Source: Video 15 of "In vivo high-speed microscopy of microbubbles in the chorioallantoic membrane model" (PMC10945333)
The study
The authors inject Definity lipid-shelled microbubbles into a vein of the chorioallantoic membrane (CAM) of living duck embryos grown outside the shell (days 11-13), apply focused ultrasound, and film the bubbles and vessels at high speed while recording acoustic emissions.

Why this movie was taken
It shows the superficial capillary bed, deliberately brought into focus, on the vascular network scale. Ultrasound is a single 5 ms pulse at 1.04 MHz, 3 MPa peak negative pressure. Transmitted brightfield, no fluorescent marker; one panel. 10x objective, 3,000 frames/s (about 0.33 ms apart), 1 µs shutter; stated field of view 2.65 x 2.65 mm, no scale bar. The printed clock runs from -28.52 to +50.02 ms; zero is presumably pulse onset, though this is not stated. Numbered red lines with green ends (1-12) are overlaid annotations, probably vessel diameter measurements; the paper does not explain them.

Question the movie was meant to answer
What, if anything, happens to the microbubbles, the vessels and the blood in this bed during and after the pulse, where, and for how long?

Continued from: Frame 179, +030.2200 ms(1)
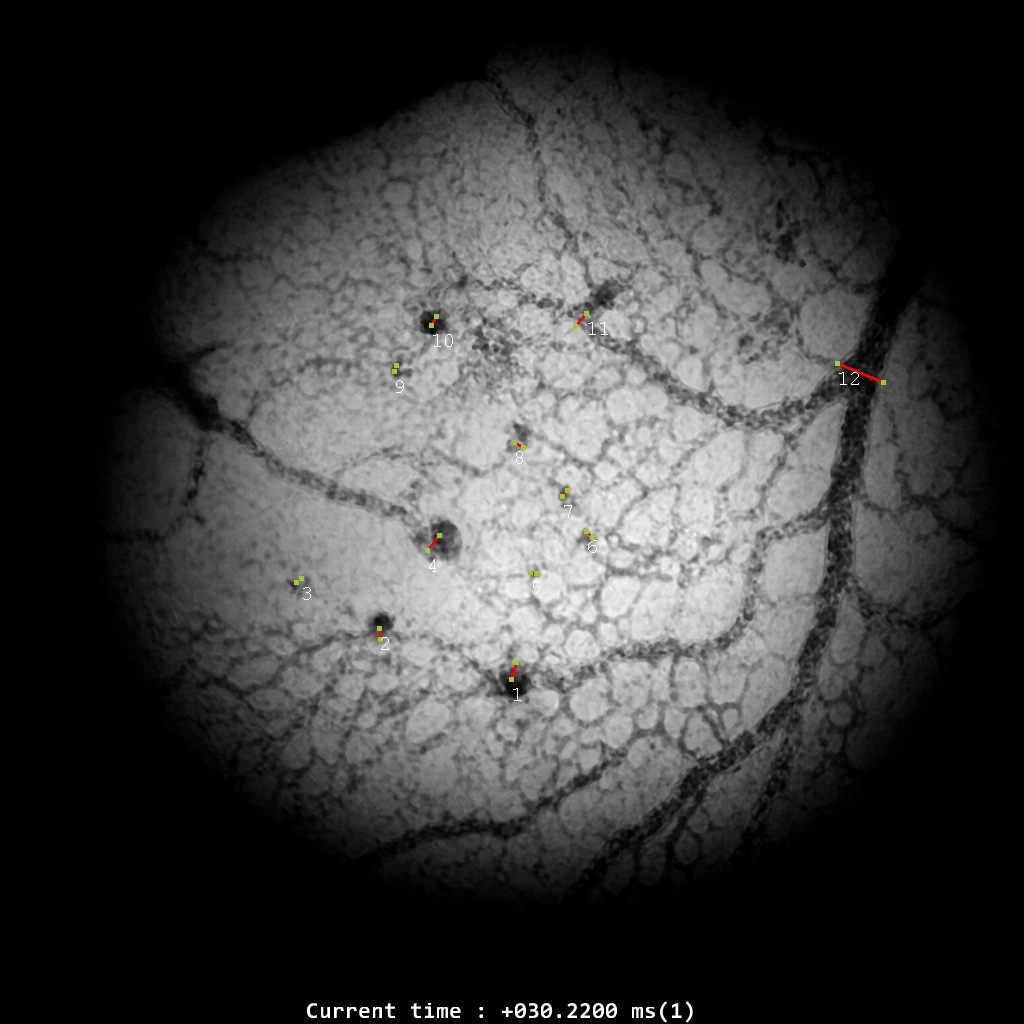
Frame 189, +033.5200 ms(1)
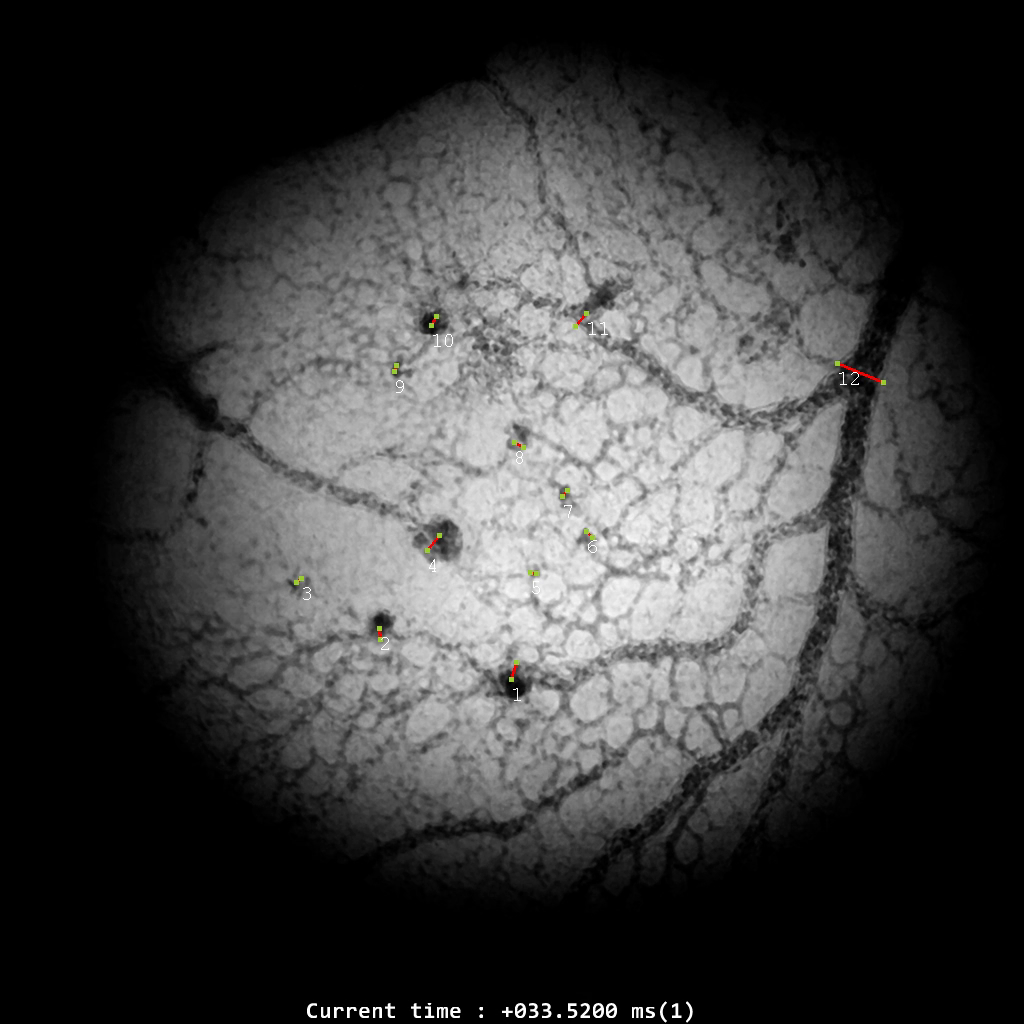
The injured sites keep filling. The marker 4 mass widens to about 0.11 mm and turns more mottled, with a lobe of cells near the measured end joining it. Its feeder still brings cells at about 18–19 mm/s through a narrow, pale column. Mottling probably reflects separate streams of cells and plasma mixing inside a pool of leaked blood, and it argues against a single gas pocket.

In the marker 1 venule, cells continue running backward at about 12–13 mm/s and form a darker, nearly continuous link to the mass, which widens to about 0.12 mm. Flow from the trunk toward a low-pressure outlet explains both the link and the growth.

The marker 10 spot now also gains width, from about 77 to 87 µm, so red cells are probably being added there. The spots at markers 6 and 7 are slightly larger. The marker 11 venule stays reversed at about 8 mm/s, and the mass beside it is unchanged or slightly larger. The branch beyond marker 4 remains empty. The trunk keeps its calibre, but between the two venules' junctions its cells creep backward at about 1 mm/s.

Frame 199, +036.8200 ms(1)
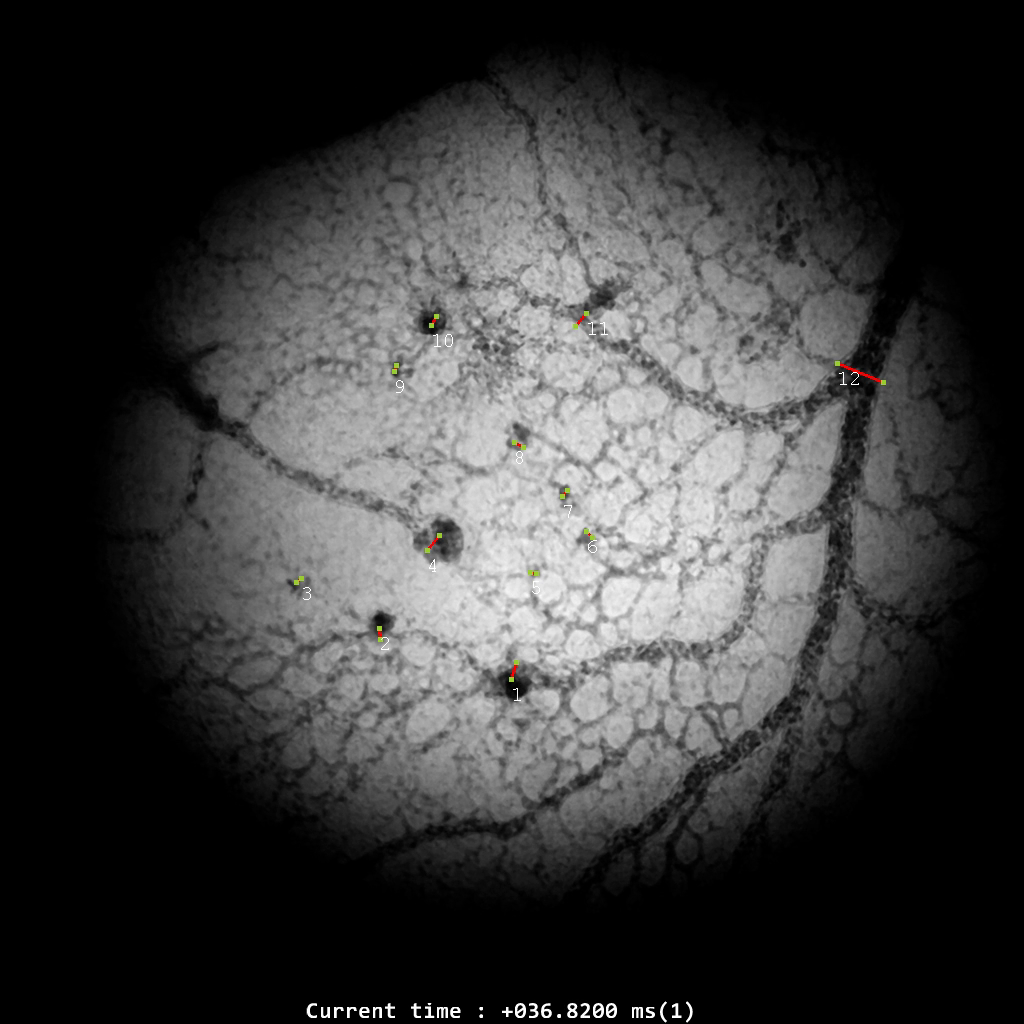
Both damaged vessels still carry red cells quickly toward their injured ends, although the pace is easing. The marker 4 arteriole runs at about 17–18 mm/s, thin strands connect its column to the mass, and the mass widens to about 0.115 mm. The marker 1 venule runs backward at about 11 mm/s, down from about 15 mm/s during the pulse, and its mass reaches nearly 0.13 mm. A slow fall in inflow as the pools enlarge fits blood pressing against tissue and the driving pressure being spent.

Patchy columns in both vessels reflect well-spaced cells moving fast and should not be read as stasis. A merely blocked, distended segment would have filled and stopped by now, so leakage is likely at both ends even though no tear is resolved.

Among the capillaries, the spot at marker 8 grows to just over 50 µm, and those at markers 3 and 6 enlarge slightly. The spots at markers 2 and 10 persist. The marker 11 venule is still reversed at about 7–8 mm/s. More than 30 ms after the probable end of sound, the branch beyond marker 4 stays empty and the trunk keeps its calibre.

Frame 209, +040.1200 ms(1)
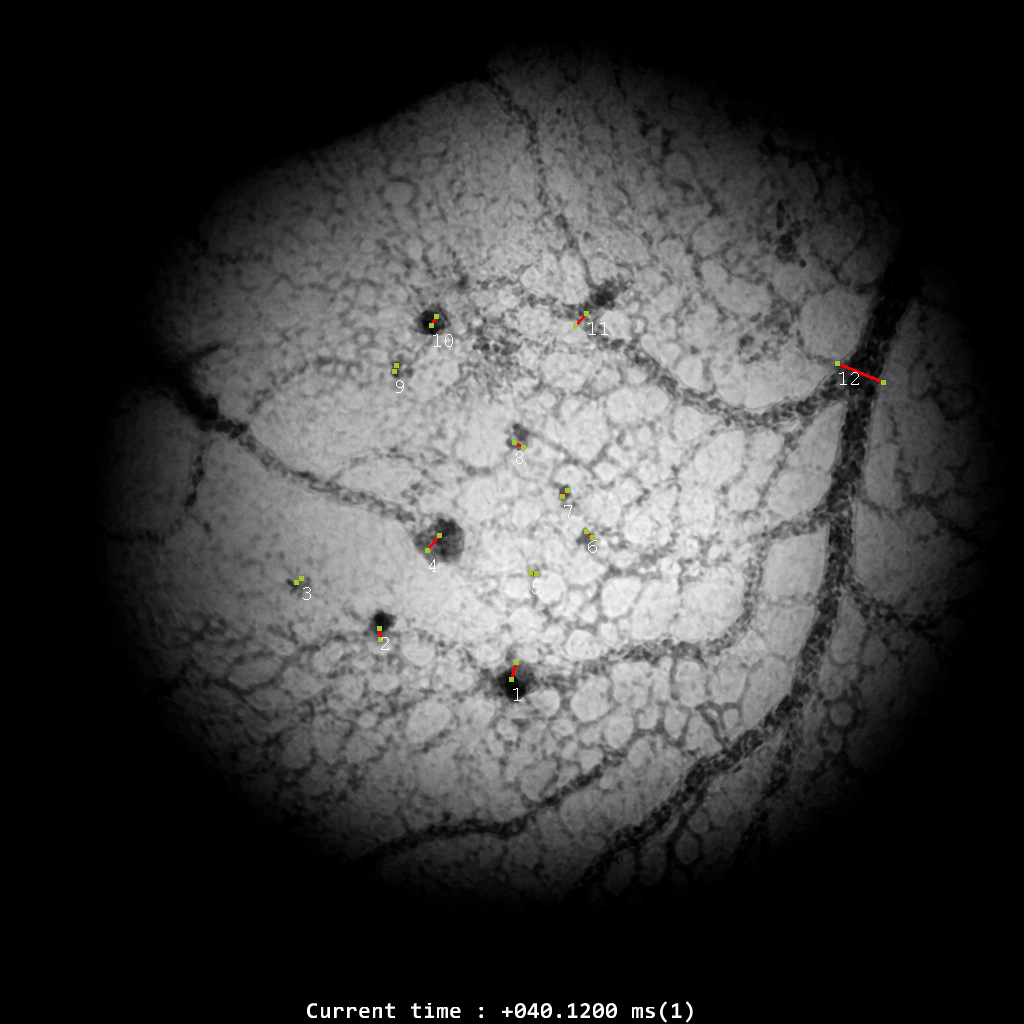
Leakage continues with slightly weaker venous inflow. The marker 1 venule runs backward at about 10 mm/s and its mass edges up to about 0.13 mm; its narrow, broken column is made of cells still moving toward the marker, so supply has not ceased. The marker 11 venule, also patchy near its injured end, is reversed at about 7 mm/s, which makes it a weaker version of the same process.

At marker 4, arterial inflow holds at about 18–19 mm/s and the mass grows to about 0.12 mm. An artery sustaining its inflow while the reversed veins slow is what one would expect if the heart keeps one side pressurised while the venous side runs down, though the difference is small and the record short.

The little spot at marker 3 grows to nearly 40 µm, and those at markers 6 and 8 enlarge slightly, so minor leaks are still active. The spots at markers 2 and 10 persist. The branch beyond marker 4 remains without its former red-cell column. The trunk keeps its calibre, and its cells between the two venules' junctions still creep backward.

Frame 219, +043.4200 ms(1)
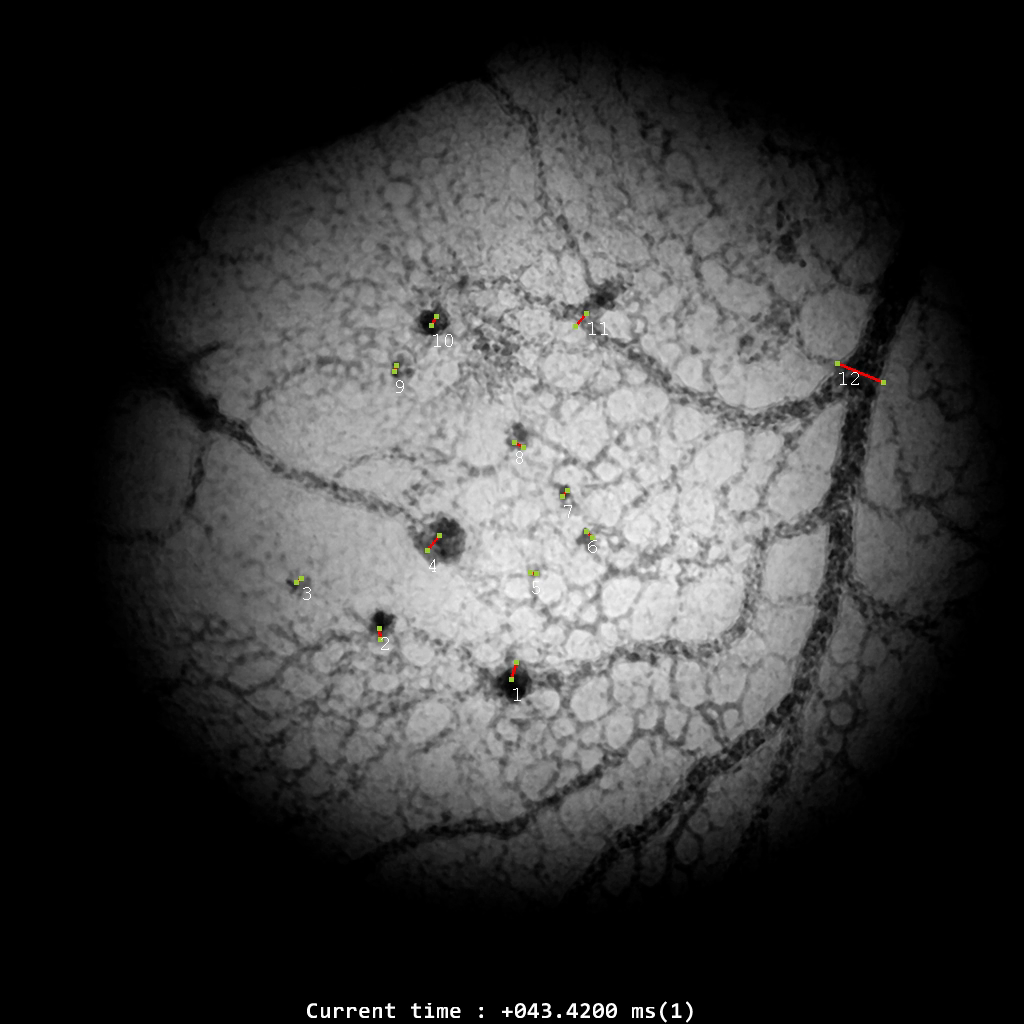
Red cells keep streaming into the marker 4 mass: the feeder forms a more continuous thread reaching its near side, cells move at about 18 mm/s, and the mass grows slightly, to just over 0.12 mm, while staying mottled. The gain in width is now small for the inflow, so blood is probably also spreading in depth, or plasma is seeping away through the tissue and leaving cells behind.

The marker 1 venule runs backward at about 10 mm/s. Its mass keeps its width near 0.13 mm in this interval, so added cells may be packing or lying above and below one another. The marker 11 venule stays reversed at about 7 mm/s.

Small dark clusters at markers 6–9 lie on capillaries that carried no such masses before the pulse. They grow only a few micrometres here. They are probably small leaks, which means injury reached the finest vessels as well as the larger feeders. The spots at markers 2 and 10 persist, the latter slowly darkening. The branch beyond marker 4 stays without its former column, and the trunk keeps its calibre.

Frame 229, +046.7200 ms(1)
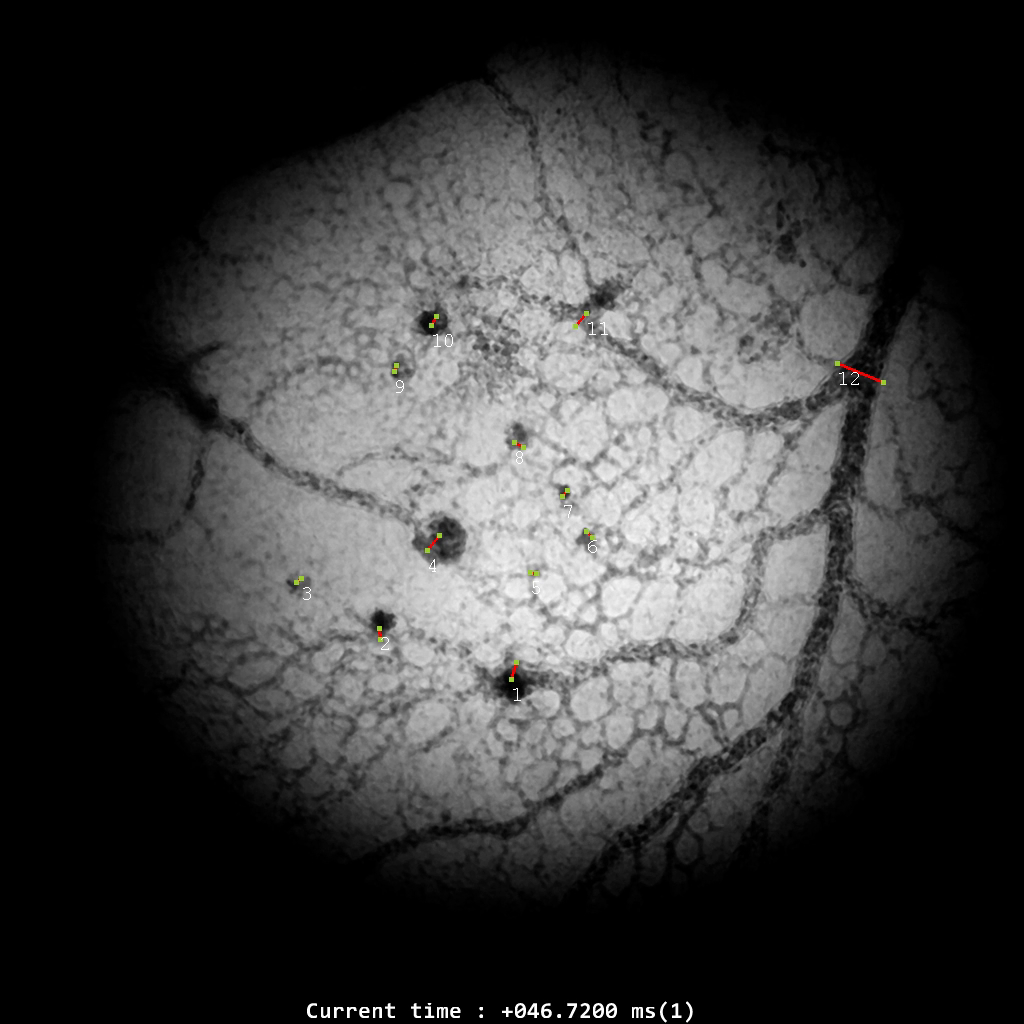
Flow into the injured bed persists, although the large masses now widen only slowly. At marker 4 the mass reaches about 0.125 mm, and streaky, swirling textures appear inside it while cells enter at about 19–20 mm/s. Incoming blood is probably stirring a pool confined by the surrounding tissue; a distended vessel segment could swirl too, but would not keep taking in blood at this rate without enlarging much faster.

The marker 1 venule remains reversed at about 10 mm/s, with its mass near 0.13 mm and darkening. The marker 11 venule is reversed at about 7 mm/s, and the mass beside it is about 0.11 mm across.

The spot at marker 9 grows most in this interval, from about 36 to 50 µm, so a capillary leak that had paused has probably resumed. Those at markers 6 and 8 gain slightly. About 43 ms after the probable end of sound, roughly a sixth of the assumed heartbeat, the branch beyond marker 4 has not recovered its column, and the trunk keeps its calibre. Whether later beats restore flow is beyond this record so far.

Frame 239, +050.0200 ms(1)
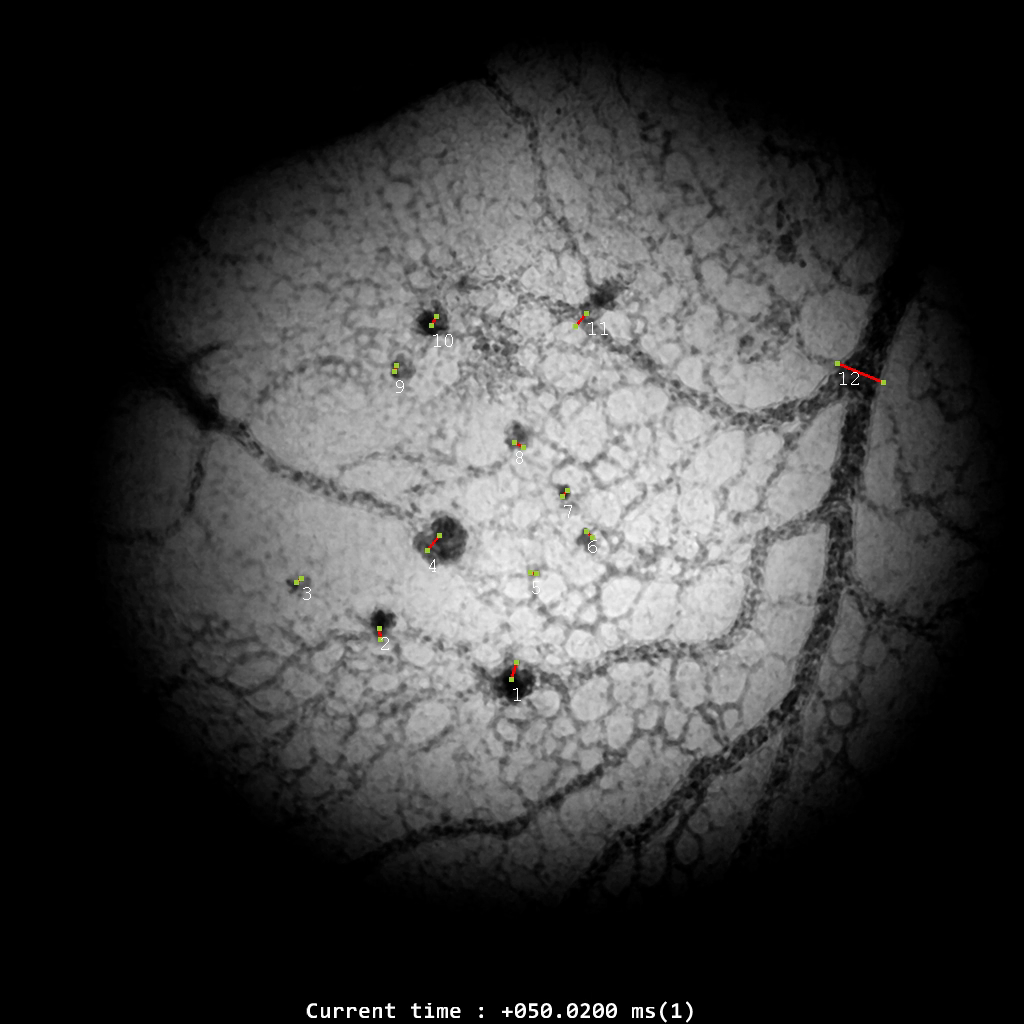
The bed ends the record still bleeding into itself. Cells enter the marker 4 mass at about 19 mm/s, and it measures about 0.13 mm across. The marker 1 venule still runs backward at about 10 mm/s into a fuller, rounder mass of similar width, while a faint strand and pale gap near the marker show sparse cells in transit. The marker 11 venule is reversed at about 7 mm/s. Capillary spots continue to gain a few micrometres, reaching about 55 µm at marker 9 and 60 µm at marker 8.

A rough budget supports leakage. A feeder about 40 µm wide running at 10–20 mm/s since the pulse would deliver 0.5–1 nl, about the volume of a ball 0.13 mm across. A blocked vessel of that width would need many hundreds of micrometres of length to hold as much, so torn walls are more likely, although none is resolved.

The branch beyond marker 4 has not refilled along its former course, and the trunk keeps its calibre though part of it flows backward. A pulse of milliseconds has left leakage and reversed venous flow lasting at least nine times longer, about 46 ms; whether these vessels clot, seal or reperfuse lies beyond this movie.

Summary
The chorioallantoic capillary bed is the duck embryo's gas exchanger. Red-cell motion before the pulse shows its plan: the trunk at marker 12 is a vein (about 4 mm/s) draining the marker 1 and 11 venules (about 2 mm/s), and the marker 4 vessel is a terminal arteriole (about 1.5 mm/s). From −28.5 to −1.13 ms this was stable. By −0.80 ms dark, probably gaseous clouds of 0.06–0.12 mm appeared together at several sites and fanned outward at 0.1–0.4 m/s, crossing tissue and vessels. The last large cloud collapsed between +3.82 and +4.15 ms, consistent with a 5 ms pulse.

Within about 1 ms of the first clouds, venous flow reversed. Blood then ran backward into the bed at about 10–15 mm/s (marker 1) and 7–13 mm/s (marker 11), and the arteriole ran forward at about 20 mm/s. Red cells collected where clouds had appeared or passed: about 0.13 mm across at markers 1 and 4, 0.11 mm beside marker 11, 0.03–0.09 mm at markers 2, 3 and 6–10. Probably, torn walls leaked.

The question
Largely answered. Gas clouds, displaced blood and reversed flow are clear (−0.80 to +3.82 ms), followed by masses absent at −28.52 ms that grow through +17.02, +33.52 and +50.02 ms. They lie on capillaries and on the ends of an arteriole and venules. The trunk keeps its calibre, but its flow almost stops between the two venules' junctions, later creeping backward, and is reversed beyond marker 12. The arteriole's branch beyond marker 4 stays empty; the pale island between markers 2 and 4 was already free of cells before the pulse. Gas was active for about 5 ms, whereas leakage and reversed flow lasted to the end, about 46 ms after the probable end of sound. Sustained fast inflow, sufficient to supply masses of this volume, argues against blocked, distended segments, but no tear is resolved. Individual bubbles, sealing and reperfusion are not shown.

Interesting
1. Clouds left their starting points, yet blood later collected mostly there. The marker 1 cloud crossed the mesh and a lower branch by +0.52 ms without leaving a mass along the way, while a large mass grew at its origin. Wall failure may happen at first expansion and exit. Quite sure of the pattern, unsure of cause. Test: film at microsecond intervals with an endothelial wall label.

2. Clouds dispersed outward in several directions. In brain slices escaping bubbles follow the beam [PMC11798480]; here a pressure gradient around the focus, or repulsion and streaming between clouds, may add sideways motion. Fairly sure of the pattern; the mechanism is a guess. Test: shift the focus and see whether the centre of dispersal follows.

3. Venules bled backward from the trunk while the arteriole bled forward, so injury made the bed a sink between artery and vein. Venous inflow declined over 50 ms, but arterial inflow hardly did. Quite sure of the directions. Test: record pressure or flow over many heartbeats, and add labelled plasma to see where leakage stops.

